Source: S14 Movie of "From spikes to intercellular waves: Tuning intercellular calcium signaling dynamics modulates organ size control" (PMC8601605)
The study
The authors combine a computer model of calcium signalling with live imaging of Drosophila larval wing imaginal discs, to ask how calcium activity in single cells and across the tissue is controlled and how it relates to organ growth.

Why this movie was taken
It is the drug-treated half of a pair testing the role of gap junctions, the channels that directly connect neighbouring cells; the partner movie is an untreated control. A wing disc expressing the calcium sensor GCaMP6f under nub-Gal4, which is active in the disc pouch, is cultured outside the larva in Grace's low-ecdysone medium without fly extract. Carbenoxolone is added to block gap junctions (the paper gives 30 µM in the methods but 100 mM in a figure legend). Grey level is GCaMP6f fluorescence, brighter when calcium rises. Single panel, spinning-disc confocal, 20x objective, one image every 10 s for 1 h; the printed clock appears to return to 00:00 at 60 min. Scale bar 100 µm.

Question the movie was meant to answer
What calcium activity, if any, do wing disc cells show when gap junctions are blocked and no fly extract is added, and where and when does it occur?

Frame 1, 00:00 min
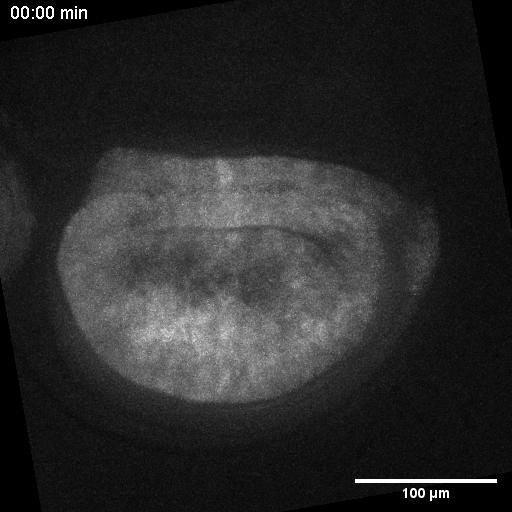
The wing disc pouch is a folded, single-layered epithelium of tightly packed columnar cells that will become the adult wing blade. nub-Gal4 drives GCaMP6f here, so the pouch stands out from the nearly dark surrounding tissue, and folds cross it as dark lines. From other work, cytosolic calcium in these cells rises when phospholipase C makes IP3, which opens IP3 receptors on the endoplasmic reticulum; released calcium promotes further release, and the SERCA pump then returns it to the store. Innexin gap junctions let IP3 and calcium pass to neighbours, so one cell's rise can recruit others into a transient or wave. Fly extract normally supplies strong stimulation, but none is present here, and carbenoxolone should close the junctions. The test is therefore whether cells still fire on their own, and whether their signals stay confined.

At the start, the pouch looks mostly at rest: the sensor glows diffusely, with no sharply bright single cells and no wavefront. A broad brighter region on one side of the pouch and a small streak near the opposite margin could be slightly raised calcium, but uneven sensor expression, tissue thickness or focus over the folds could equally explain them. Only change over time will separate these.

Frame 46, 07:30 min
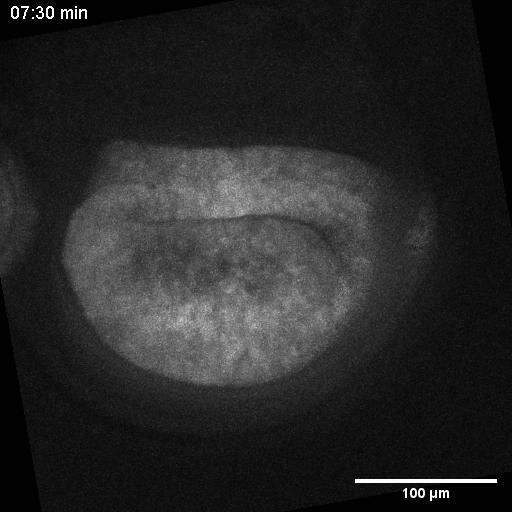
Pouch cells fire calcium spikes on their own from the first minute, without fly extract. At 00:30 the streak near the margin flashes and three small interior sites brighten, all fading within about half a minute, and another site flashes at 01:40. At 04:30 a sharply bright spot, roughly 5 µm across and so one or a few cells, lights up near the pouch margin and stays on for about a minute; a second, interior site joins it at 05:10–05:30. Brief spots follow at 05:40, and at 06:20–06:50 a small burst lights the margin at the opposite end, several interior sites and one cell beside the fold. Nearly all is dark again by 07:30.

Most rises last only 10–20 s and the longest about a minute, and no bright front is seen around any of them. This fits a brief IP3-driven release, then SERCA clearance, with too little IP3 or calcium reaching neighbours to recruit them. That is what closed gap junctions predict, but weak stimulation alone could also keep spikes local, so the untreated partner matters.

The broad brighter region dims in place over the first minutes without spreading. As the disc also shifts, focus change or bleaching is at least as likely as falling calcium.

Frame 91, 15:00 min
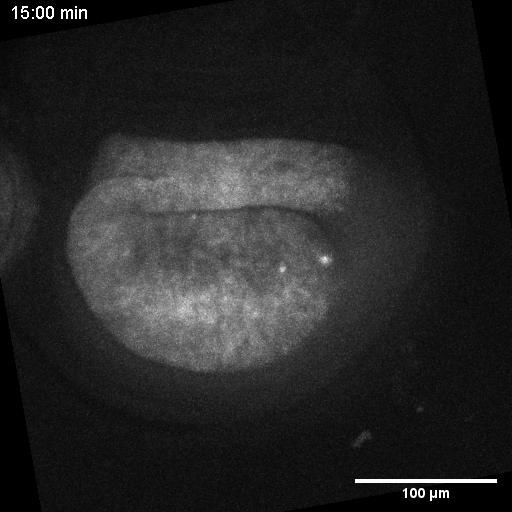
Pouch cells now fire almost continuously, each alone and mostly for one or two images. About fifty small spikes appear in these seven and a half minutes, scattered through the pouch and at its margin, with a few across the fold. Clear examples are an interior site at 10:30, another at 10:50, two at 12:10 and a group of separate specks at 12:50. At 13:40 a strong spike about 6 µm across, one or a few cells, saturates the sensor and is almost gone 10 s later. A marginal site stays raised longer, from 14:20 to about 15:30, and a different interior site flashes at 15:00.

A rise that is over in 10–20 s implies that IP3 receptors open briefly and SERCA recovers the calcium at once. Sites lit together are separated by tissue that stays at rest, with no front passing between them, which argues against a travelling wave. Probably individual cells cross their IP3 threshold at random, without exciting their neighbours. In other work, wing discs with the innexin Inx2 knocked down show similar random 'sparkles' in single cells or small groups (PMC4980486).

The marginal streak vanishes as that side of the pouch leaves view, favouring focus or tissue movement over falling calcium.

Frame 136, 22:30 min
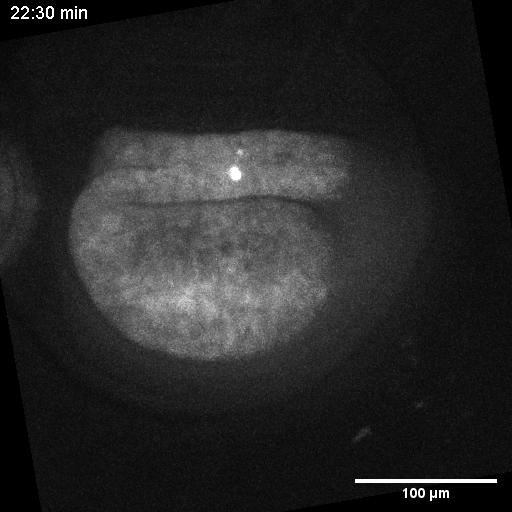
Pouch cells keep firing separately at a high rate, and cells across the fold now produce the most intense calcium rises. At 15:20 a site there, about 7 µm across, saturates the sensor and is fading by 15:40. Short spikes then scatter through the pouch, with several at 15:50–16:40 and stronger single ones at 17:50 and 18:20, and a site across the fold fires at 19:40–19:50. The scatter continues to fit cells crossing their IP3 threshold largely at random.

At 21:20 a second site across the fold, about 13 µm from the 15:20 one, rises abruptly and is still saturated at 22:30, so calcium stays high far longer than the usual 10–20 s. It spans roughly 10 µm, which could mean a few coupled cells and therefore incomplete block, although glare from a saturated signal could enlarge it. After the first 20 s its outline no longer grows, so calcium is not spreading outward. Pouch sites also flash at 22:10, and a small spot about 14 µm from the large one lights at 22:30 with no rise between; it may be independent. A large transient or sustained calcium in a stressed or dying cell both remain possible; later clearance would favour a transient.

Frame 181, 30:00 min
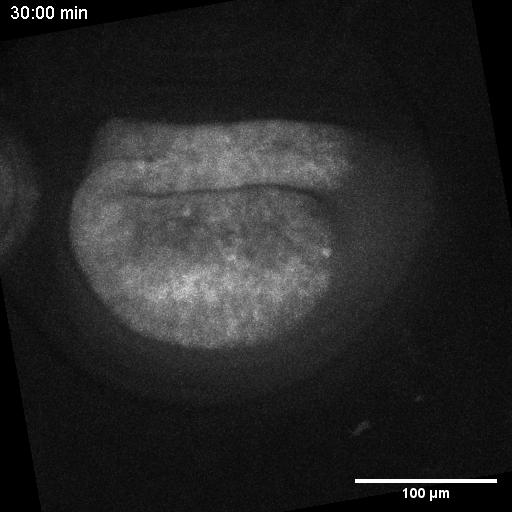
The strongly active site now returns its calcium to baseline, so it made a large transient and not a lasting overload. It stays saturated until about 24:20 and then falls over roughly half a minute, giving a total of just over three minutes, about ten times longer than most spikes here, perhaps through prolonged IP3 production or slow SERCA clearance. The sensor settles at its earlier level, which argues against a dying cell that lost it. No ring of neighbours responds, the best sign so far that cells are poorly coupled or too weakly excitable to relay the signal. One site about 12–14 µm away does fire repeatedly, at 22:30, 23:00–23:10 and 24:10, only while the large event lasts. It could be getting a little IP3 or calcium from the active cell, or both could share a stimulus.

Elsewhere single sites keep firing: an interior one at 23:30, a faint one about 30 µm from the large event at 23:40, marginal and interior ones at 25:00, a bright one beside the fold at 26:20 and another in the pouch from 26:30 to about 27:00. Activity is lower after that, with one clear spike at 29:00 and several weak spots, tens of micrometres apart, around 29:40–30:00. That spacing without a connecting front favours independent firing.

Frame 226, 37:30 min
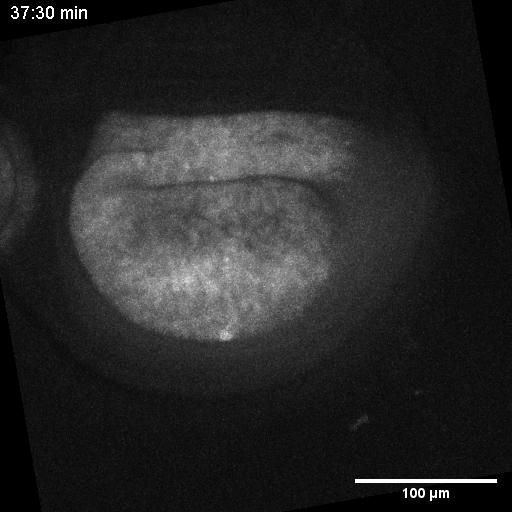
The pouch cells fire less often now, then produce an intense, compact spike. The 30:00 spots fade within about half a minute, and between 31:00 and 35:50 only scattered brief signals appear: two marginal sites together at 33:50, over 40 µm apart, and an interior one at 35:10. At 36:00 three separate pouch sites are lit. At 36:20 calcium surges at another interior site about 9 µm across, probably one or a few cells; it stays saturated to about 37:00 and only a faint speck remains at 37:30. A large release can therefore be cleared in little over a minute, which fits strong IP3-receptor opening followed by SERCA uptake. The site lies within roughly 10 µm of a weak 29:40 spot, so the same cell or a neighbour may have fired again.

At 37:10 a broader patch lights at the pouch margin, about 50 µm away, and weak specks appear beside the fold. No front is seen linking these sites, and no ring of neighbours responds to the intense spike, again consistent with poor coupling. The marginal patch, near 10 µm, could still include a few cells sharing calcium.

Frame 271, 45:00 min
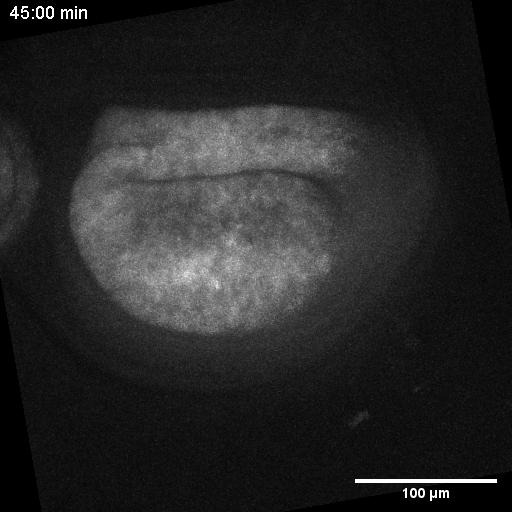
The marginal patch makes a long calcium rise and a second strong site fires nearby, before the pouch becomes quieter. The patch stays high until about 39:20 and is dark by 40:00, so calcium was raised there for roughly two and a half minutes. A faint band runs from it some 20 µm into the pouch, perhaps the tilted body of a columnar cell or slight sharing with cells beside it. At 38:40 an interior site about 30 µm from the patch, beyond the inner end of this band, surges for about 40 s and fades by 39:50. A link between the two is possible, but no front crosses the gap and the wider epithelium stays at rest.

A site across the fold, at the end of that strip, fires from 40:20 to 41:30. Afterwards only small signals appear: a one-image spike at 42:40, and one interior site that brightens at 43:20–43:40 and again at 44:30–45:00, probably the same cell or a close neighbour firing twice. At 45:00 another weak spot, about 30 µm from the lost patch, is also visible. The lower rate could reflect falling IP3 production.

The broad brighter region keeps its place and shape, so uneven expression or thickness now explains it better than calcium signalling.

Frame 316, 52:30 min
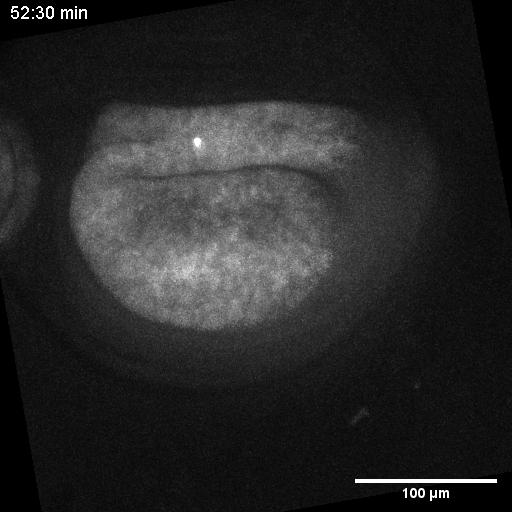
Single pouch cells, or very small groups, again fire strong calcium spikes, and their durations differ widely. At 45:10 an interior site about 30 µm from the weak 45:00 spot surges. It is saturated for about a minute, then dims and shrinks in place until about 48:20, so calcium is raised for about three minutes. This slow fading without spread fits SERCA gradually refilling the store while IP3-driven release declines. At 46:00 a spot about 13 µm from it flashes in a single image; whether it was triggered by the active site or fired by chance cannot be told. An equally intense spike beside the far end of the fold, over 100 µm away, lasts only from 45:50 to 46:10, with no front between them, so the two probably fired independently. Another strong spike near the fold at 48:00 is confined to one image.

Only weak signals appear from 48:40 to 51:20, notably around 49:20–49:50. At 52:10 a cell or small group across the fold fires intensely, about 6 µm wide, and is still saturated at 52:30. A faint tail on one side could be slight sharing with a neighbour, or a tilted columnar cell body; whether it spreads should distinguish these.

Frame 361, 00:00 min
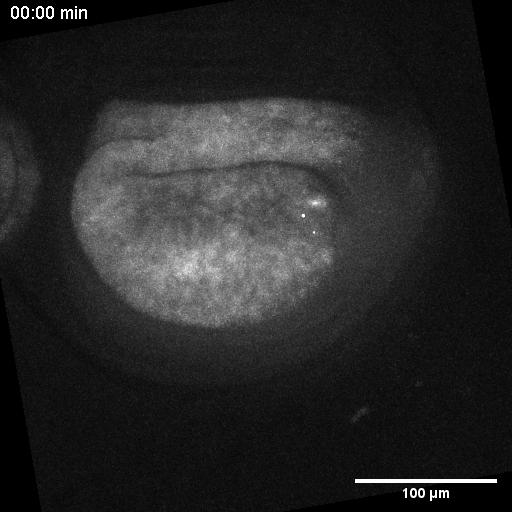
Calcium activity stays local to the end of the hour (the clock has rolled over to zero). The intense spike across the fold, on since 52:10, is cleared by about 53:00. Its faint tail recruits no visible neighbours, though brief sharing remains possible. At 53:50 a strong spike near the pouch margin lasts only one or two images, and weaker signals follow at 54:40, at the margin at 56:20–57:10 and at an interior site at 57:30.

Two stronger events then overlap. A site at the pouch margin far from the fold is bright from 59:00 to 59:40 and is then cleared. From 59:10 a patch just below the end of the fold rises; it is about 12 µm long and 7 µm wide, perhaps a few cells sharing calcium or one tilted cell. It peaks by 59:40 and is already dimming at 60:00 without having spread. Two hard-edged points near it exist only in the very last image and are more likely camera hits or debris than cells, although one-image spikes cannot be ruled out.

Overall, these cells fire without fly extract, at scattered times and places, and no tissue-wide wave was seen. The untreated partner disc shows no wave either, so the pair cannot show that blocked junctions caused the confinement; it does fire far fewer spikes.

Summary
Wing disc pouch cells expressing GCaMP6f fire frequent, local calcium spikes without fly extract. From other work, phospholipase C makes IP3, IP3 receptors release calcium from the endoplasmic reticulum, SERCA pumps it back, and gap junctions can relay the signal (PMC4980486, PMC5317010). The movie shows only the calcium.

Spikes begin within the first minute (00:30, 01:40) and peak at about six per minute between 10:00 and 20:00. They then fall to little more than one per minute after 40:00, while the resting sensor signal and image texture hold steady, so the decline is probably biological. About three-quarters last 20 s or less. A few last minutes: a site across the fold (21:20 to about 24:30), a marginal patch (37:10 to about 39:20) and an interior site (45:10 to about 48:20). Other strong spikes come at 13:40, 15:20, 36:20, 38:40, 45:50, 48:00, 52:10 and 59:00, and a patch near the end of the fold is still fading at 60:00. The larger events followed to their end fade in place, and no ring of cells responds. Probably, single cells cross their release threshold largely at random and fail to recruit neighbours. The broad bright region persists, which favours uneven expression or thickness.

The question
With carbenoxolone and no fly extract, pouch cells show spontaneous spikes in single cells or very small groups, throughout the hour and across the pouch, at its margin, beside the fold and, less densely, across the fold. No intercellular wave is seen.

Counted in the same way, this disc gives well over a hundred spikes and the untreated partner disc only about four to nine, also without a wave. The pair therefore links the blocker with more single-cell spiking, not with loss of a wave. One explanation is that coupled cells normally drain IP3 and calcium into neighbours and so stay below threshold; that is a guess. There is one disc per condition, and another unblocked disc from the study (with ryanodine-receptor RNAi) gave an intermediate count, so disc-to-disc variation matters. In other work, Inx2 knockdown gives similar random sparkles (PMC4980486), confined spikes occur in medium without extract (PMC5317010), and carbenoxolone stops extract-driven oscillations (PMC5317010). Cell outlines are not resolved here, and spikes shorter than the 10 s interval can be missed.

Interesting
1. Firing declines about fourfold after the first half hour. Cells may settle after dissection, run down IP3 production, or respond to the drug over time. Moderate confidence in the decline, low in the cause, since only one disc is shown. Test with many discs, drug added at different times after dissection, and washout.

2. Duration varies from one image to over three minutes. The cells with long events return to their earlier sensor level, which argues against sensor loss from dying cells. They may differ in IP3 production or SERCA clearance. Moderate confidence in the difference. Test with partial SERCA or IP3-receptor knockdown and a cell-death dye.

3. A site 12–14 µm from the 21:20 event fired three times, only during that event, and a spot about 13 µm from the 45:10 event flashed once during it. Spikes 7–20 µm apart occur within a minute of each other slightly more often than shuffled times predict. Residual coupling or a shared local stimulus could explain this. Low confidence, because the excess is small. Test with membrane labelling, dye transfer to check the block, and innexin knockdown, since carbenoxolone can have other targets.

